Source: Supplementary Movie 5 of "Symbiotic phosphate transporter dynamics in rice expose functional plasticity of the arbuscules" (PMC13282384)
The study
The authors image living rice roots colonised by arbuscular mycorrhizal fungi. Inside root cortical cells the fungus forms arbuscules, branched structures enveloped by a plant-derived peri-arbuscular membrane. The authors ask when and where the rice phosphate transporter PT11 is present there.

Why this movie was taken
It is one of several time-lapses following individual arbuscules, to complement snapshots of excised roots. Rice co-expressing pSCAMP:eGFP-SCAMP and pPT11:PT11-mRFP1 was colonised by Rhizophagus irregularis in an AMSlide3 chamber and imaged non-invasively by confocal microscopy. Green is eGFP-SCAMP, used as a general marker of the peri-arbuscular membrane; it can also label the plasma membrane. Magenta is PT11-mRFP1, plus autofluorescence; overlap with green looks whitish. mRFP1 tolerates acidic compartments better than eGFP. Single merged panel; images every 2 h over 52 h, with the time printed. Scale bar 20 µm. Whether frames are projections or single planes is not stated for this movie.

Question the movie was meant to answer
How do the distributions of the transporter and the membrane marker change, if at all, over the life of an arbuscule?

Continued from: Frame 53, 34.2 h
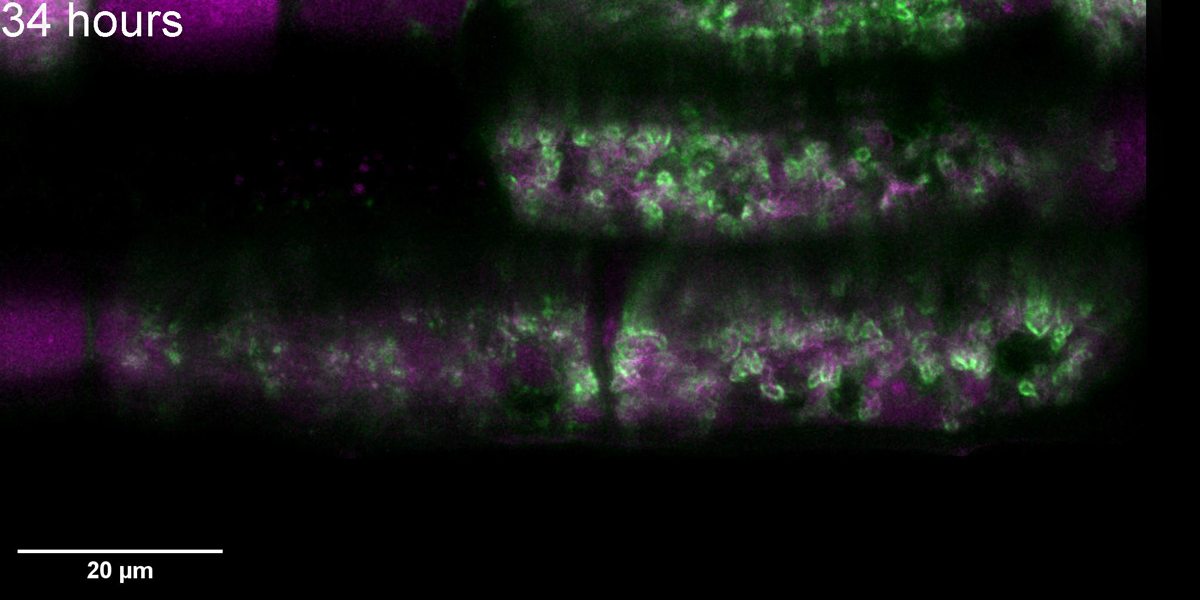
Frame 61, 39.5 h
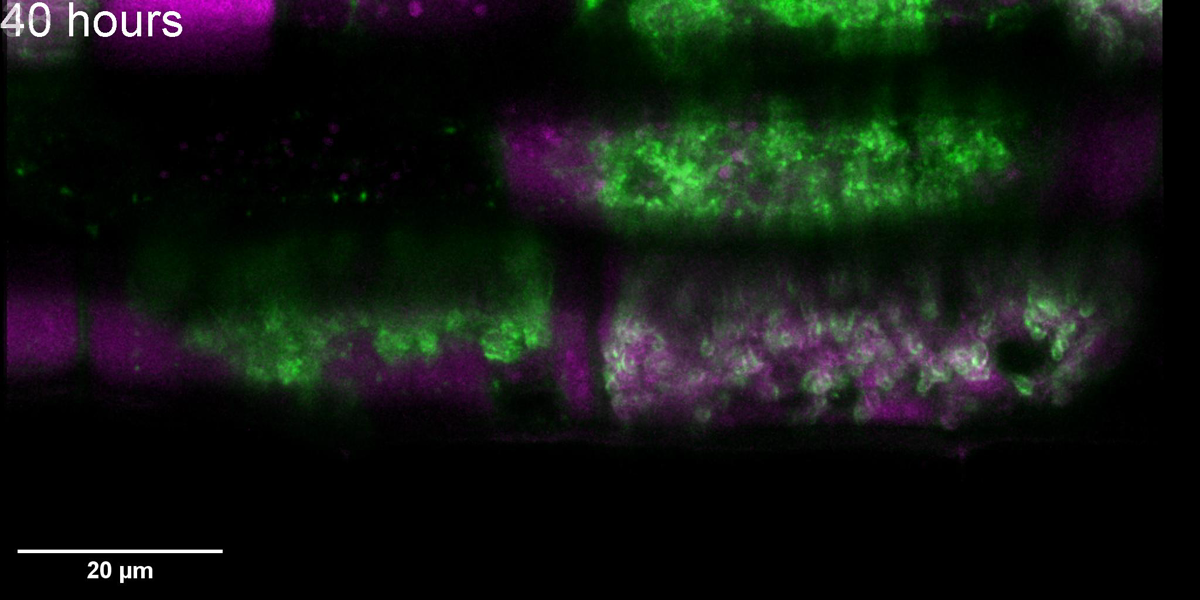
Three arbuscules are now collapsing within a few hours of one another, and as they do the peri-arbuscular membrane loses PT11 but keeps, or even gains, SCAMP. In the lower left arbuscule and the one at the top edge, PT11 relative to SCAMP halves between 34 and 36 h. The lower left loops disappear, and its SCAMP gathers into clumps by 38–40 h, shrinking from about 48 to 36 µm. The upper one still has PT11 on its loops at 36 h, pulls back from both ends, and by 40 h is a bright, granular SCAMP mass with less than half that PT11 per SCAMP. The lower right arbuscule keeps its loops and PT11, so neither bleaching nor a detector change explains the switch. In fixed rice roots, another membrane protein, ARK1, also stays on collapsing branches (PMC6224560).

Smooth PT11-channel signal fills the space each shrinking arbuscule vacates, probably the vacuole, where mRFP1 cut from degraded PT11 could survive, though autofluorescence may contribute. SCAMP may rise through membrane compaction or active trafficking; either way, this SCAMP cannot be in a strongly acidic lumen. The upper arbuscule appeared last of the three main ones yet collapses before its lower right neighbour, so age alone does not set lifespan.

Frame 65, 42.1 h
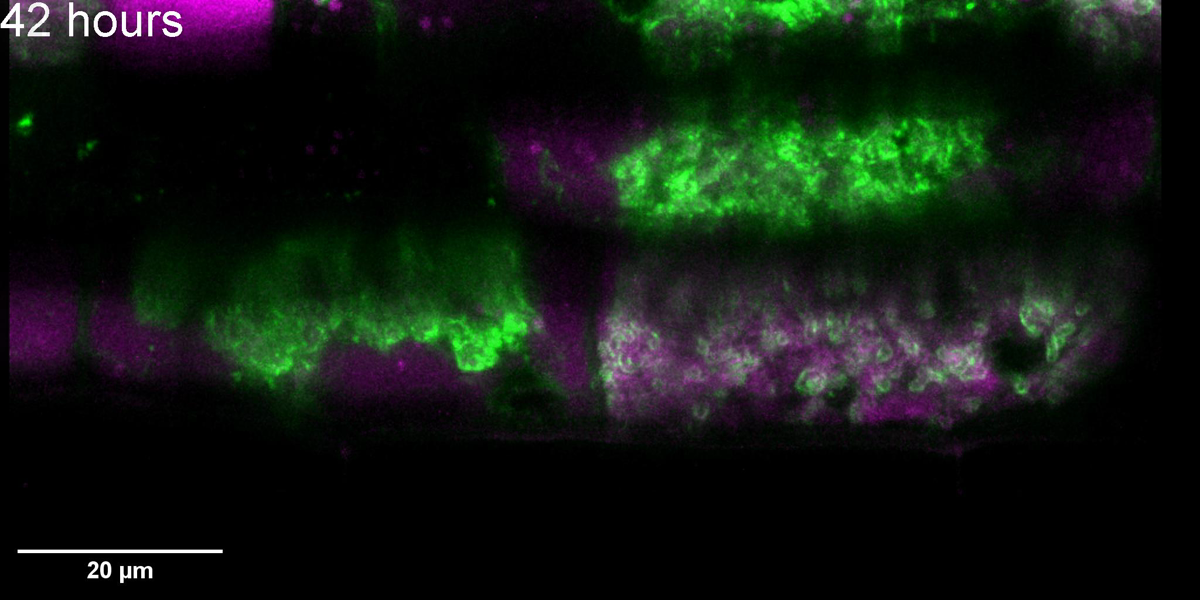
The collapsing arbuscules keep condensing, and the membrane packed around them becomes still more SCAMP-rich while PT11 stays low. By 42 h the lower left one shortens from about 36 to 32 µm, drawing away from the end wall as its separate clumps join into a continuous band. The upper one shortens from about 40 to 37 µm and loses most of its remaining PT11 spots. A faint SCAMP strand in the space it left may be cytoplasm or residual membrane.

Compaction within the view should concentrate SCAMP without raising its total, but between 40 and 42 h the total rises by about 10% in the upper cell and 25% in the lower left one, and the out-of-focus signal beside the lower left mass brightens too. Membrane moving in from other depths could do this, or added membrane traffic. SCAMPs cycle between the trans-Golgi, endosomes and plasma membrane in other plant cells, and the host may be delivering digestive enzymes, though nothing here shows that cargo.

The smooth PT11-channel signal in the vacated spaces dims slightly, so mRFP1 is not visibly building up there. The lower right arbuscule retains PT11-bearing loops, so collapse is not field-wide. Yet three neighbours of different ages broke up within about four hours, so they may share a trigger, perhaps a common supplying hypha.

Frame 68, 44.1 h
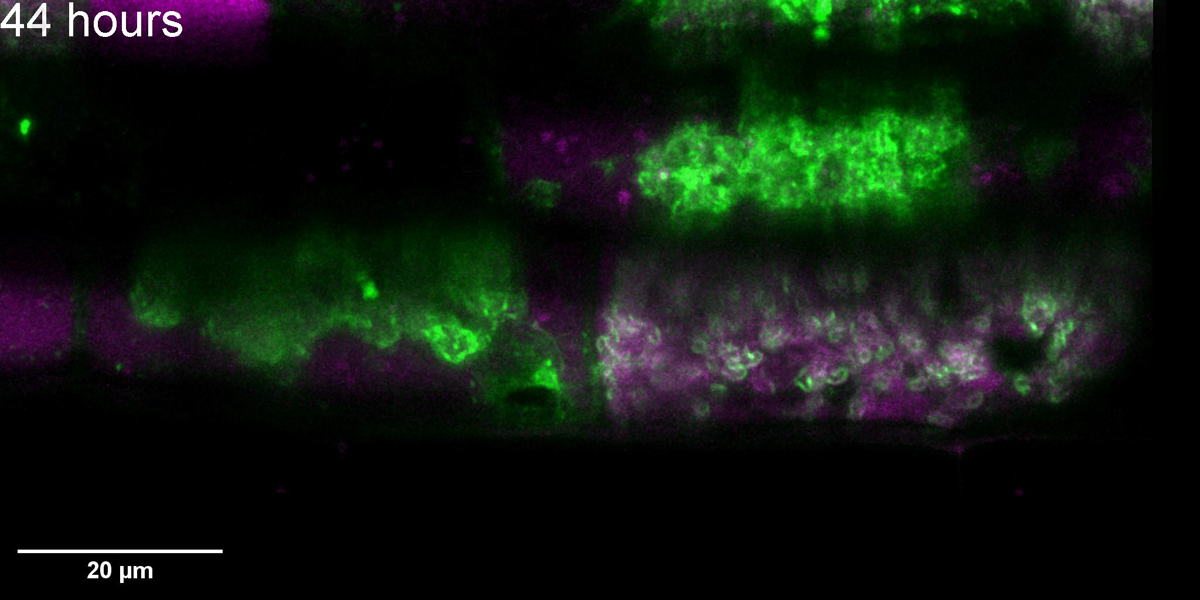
The upper arbuscule keeps condensing, shortening from about 37 to 32 µm between the 42 h and 44 h images as its SCAMP-rich membrane packs into rounded lobes. It leaves behind a small SCAMP-positive body and a few PT11-channel puncta. The earlier strand now looks like this ring-like body, so a detached fragment is more likely. The puncta could be endocytic bodies carrying mRFP1, but similar ones have been present in the neighbouring upper-row cell, which has no arbuscule in view, so autofluorescent bodies are at least as likely.

In the lower left cell, the SCAMP band breaks up and blurs toward its far end, while SCAMP brightens around the dark oval near the end wall. That oval has kept its place since the start, through the arbuscule's mature phase and its collapse, so it is probably the nucleus rather than a hypha. A thin curved boundary now sets off the cytoplasm around it, perhaps because the shrinking arbuscule has left the vacuole room to expand. Movement out of focus could explain the band's blurring as well as membrane loss, so SCAMP's earlier rise there is not sustained in this view.

The lower right arbuscule keeps loops carrying both proteins.

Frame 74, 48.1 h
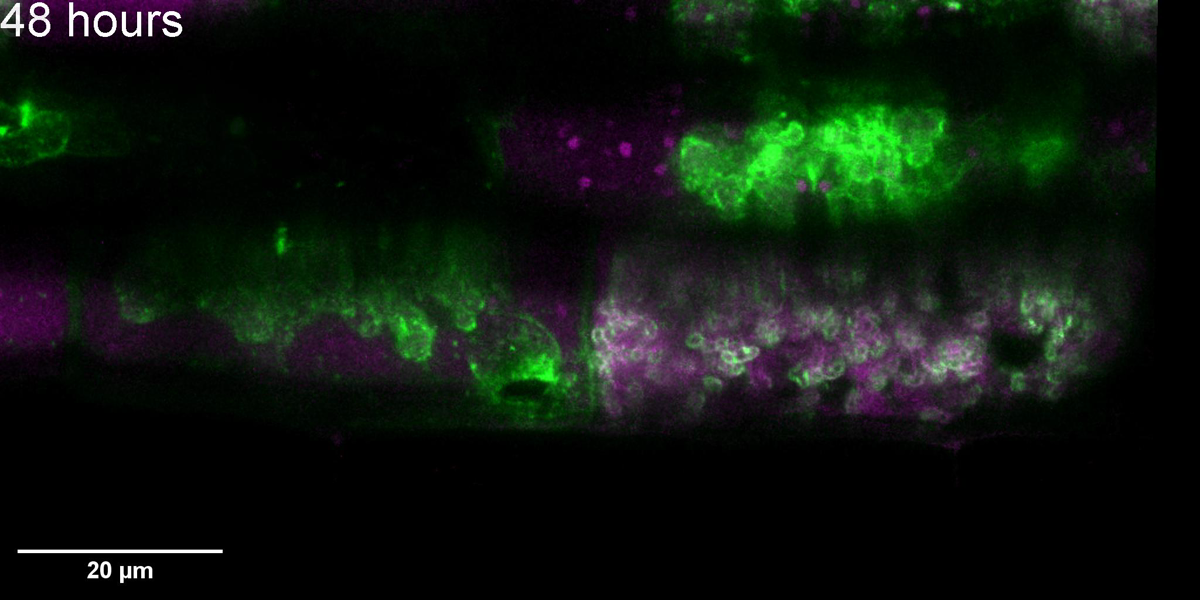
The two main collapsing arbuscules continue to shrink inside cells that still look alive. The upper one shortens from about 32 to 27 µm, and its SCAMP-rich membrane draws into thicker lobes. The ring-like body it left fades by 46 h, when a thin SCAMP strand, probably cytoplasm, crosses the vacated space; a separate SCAMP-rich fragment stays beyond its other end. Round PT11-channel bodies without SCAMP stand out in the vacated space by 48 h, and their arrangement changes between images, so they are probably mobile. Similar bodies occurred for many hours in the neighbouring upper-row cell before any arbuscule was visible there, and autofluorescent bodies are known in rice roots (PMC6224560), so they need not carry PT11-mRFP1.

In the lower left cell, the SCAMP band thins into small lobes. Fine SCAMP puncta now speckle the dome of cytoplasm around the persistent dark oval, probably the nucleus. This fits cytoplasm rich in Golgi-derived or endosomal compartments, but whether they serve degradation is unknown.

The lower right arbuscule keeps loops bearing both proteins. In the upper-row cell beyond the collapsing one, bright SCAMP bodies seen at its far end since about 40 h are followed by a SCAMP-outlined structure without visible PT11 by 48 h, possibly early fungal accommodation, or simply cytoplasm entering focus.

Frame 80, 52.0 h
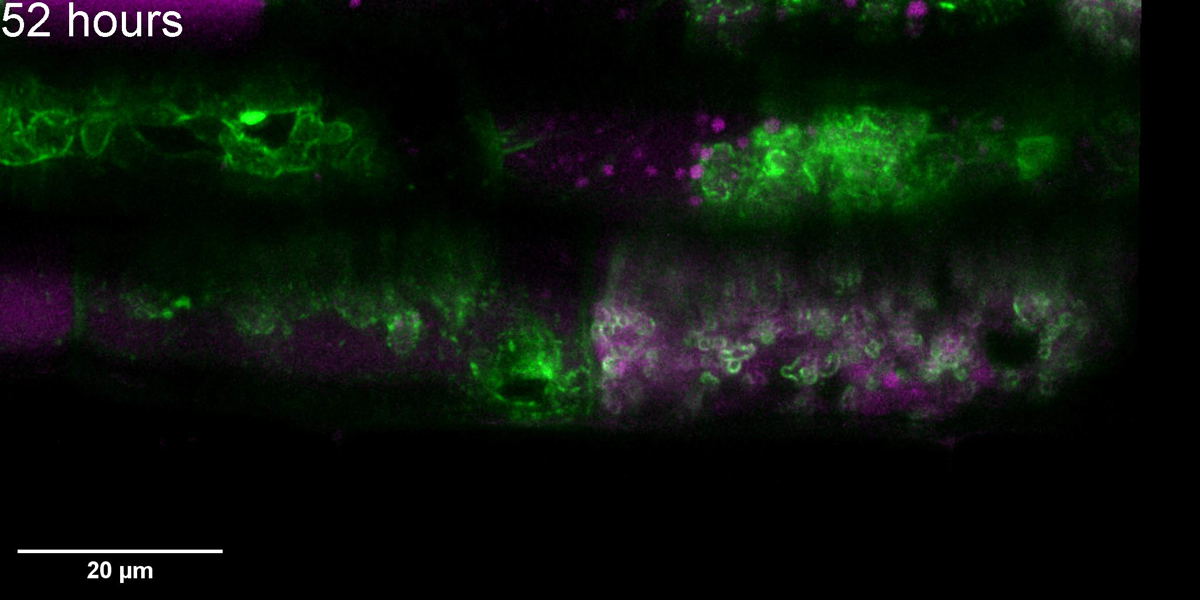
A new arbuscule is probably forming in the upper-row cell beyond the end wall of the collapsing one, again with SCAMP-marked membrane and no visible PT11. By 50 h, faint loops, a bright SCAMP body and a small ring appear. By 52 h a looped network surrounds dark cores, probably hyphae, and reaches about 28 µm beyond the edge seen at 48 h. This supports early fungal accommodation, though cytoplasm or a focal shift could contribute.

The upper collapsing arbuscule shortens further, and its SCAMP falls by about a quarter, which fits membrane being cleared. Round PT11-channel bodies cluster at its edge; they could take part in turnover, but similar bodies in a cell without an arbuscule make autofluorescence likely. In the lower left cell the lobes fade, and the dome around the dark oval loses its smooth outline. The lower right arbuscule keeps loops bearing both proteins, but a few round PT11-channel patches without SCAMP stand out, possibly early turnover or merely autofluorescence.

Across these cells, PT11 probably occupies a narrower window than SCAMP: it arrives after the membrane forms and is lost while SCAMP remains.

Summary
Rice cortical cells build peri-arbuscular membrane around fungal branches, and PT11 there is thought to import phosphate the fungus releases. The movie shows neighbouring cells out of step. At 0 h the lower left arbuscule carried PT11, while its right neighbour had abundant SCAMP and no clear PT11. In the upper cell, SCAMP-marked membrane gathered and spread from about 2 to 8 h, probably around a branching hypha. PT11 appeared on its loops at 10 h, rose by 12 h and then levelled off. An arbuscule partly visible at the top edge followed the same order. Fine branches were rearranged until about 28 h. The lower left and top-edge arbuscules broke up at 34–36 h and the upper one at 36–40 h; all lost PT11 as they condensed into SCAMP-rich masses. These shrank through 52 h, with SCAMP eventually fading. The lower right arbuscule gained PT11 on its loops by 10 h and kept loops bearing both proteins to the end; its later rise in PT11-channel signal lay between the loops. At 50–52 h a SCAMP network without visible PT11, probably a new arbuscule, appeared in the next upper-row cell.

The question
The two distributions do change, and differently: SCAMP marks the membrane before PT11 is detectable and remains after PT11 is lost. The upper arbuscule shows this best, from SCAMP alone (4–8 h), through PT11 arrival (10–12 h) and steady overlap (to 36 h), to SCAMP with little PT11 (40–42 h). At 42 h the lower right arbuscule still has PT11 on its loops, which argues against bleaching or a detector change. Loss is clear in three arbuscules. Arrival is less certain, because focus drifted early, faint PT11 could be missed and autofluorescence shares its channel; but between 8 and 10 h PT11 relative to SCAMP rose about fivefold in the upper cell and hardly at all in the lower left one, which refocusing alone should not do. Only the upper arbuscule is seen in full through nearly the whole cycle. Earlier work likewise found PT4 and PT11 on fine branches of mature arbuscules but not in young or degenerating ones (PMC13655796).

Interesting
1. SCAMP intensifies during collapse. In the upper cell its total rises by nearly a third from 36 to 42 h, more than compaction within the view should give. Membrane shifting in depth could still contribute: in a projected sister movie, SCAMP falls during collapse and only partly recovers. Secretory or endosomal traffic may also rise, perhaps delivering digestive enzymes. Photoconvertible SCAMP could separate old from new protein, alongside a tagged hydrolase.

2. Smooth PT11-channel signal fills vacated spaces. In another movie of the study it fills cells as their arbuscules collapse, while areas without arbuscules stay dark, so vacuolar degradation of PT11-mRFP1 is plausible, with moderate confidence. The round bodies without SCAMP are weaker evidence, because they also occur in a cell with no arbuscule in view from about 20 h and may be autofluorescent. Spectral imaging, roots without mRFP1, a vacuole dye, blots for free mRFP1 and concanamycin A would test both.

3. Three arbuscules of different ages broke up within about four hours, while the lower right one, older than the upper, survived. Age alone therefore does not set lifespan, and the three may share a trigger, such as a common supplying hypha; that is a guess. A probable new arbuscule then formed beyond the collapsing one, perhaps by chance. Longer tracking with a fungal stain and a collapse-associated reporter such as MYB1 could test whether fungal connections, local phosphate delivery or fungal state sets the timing.

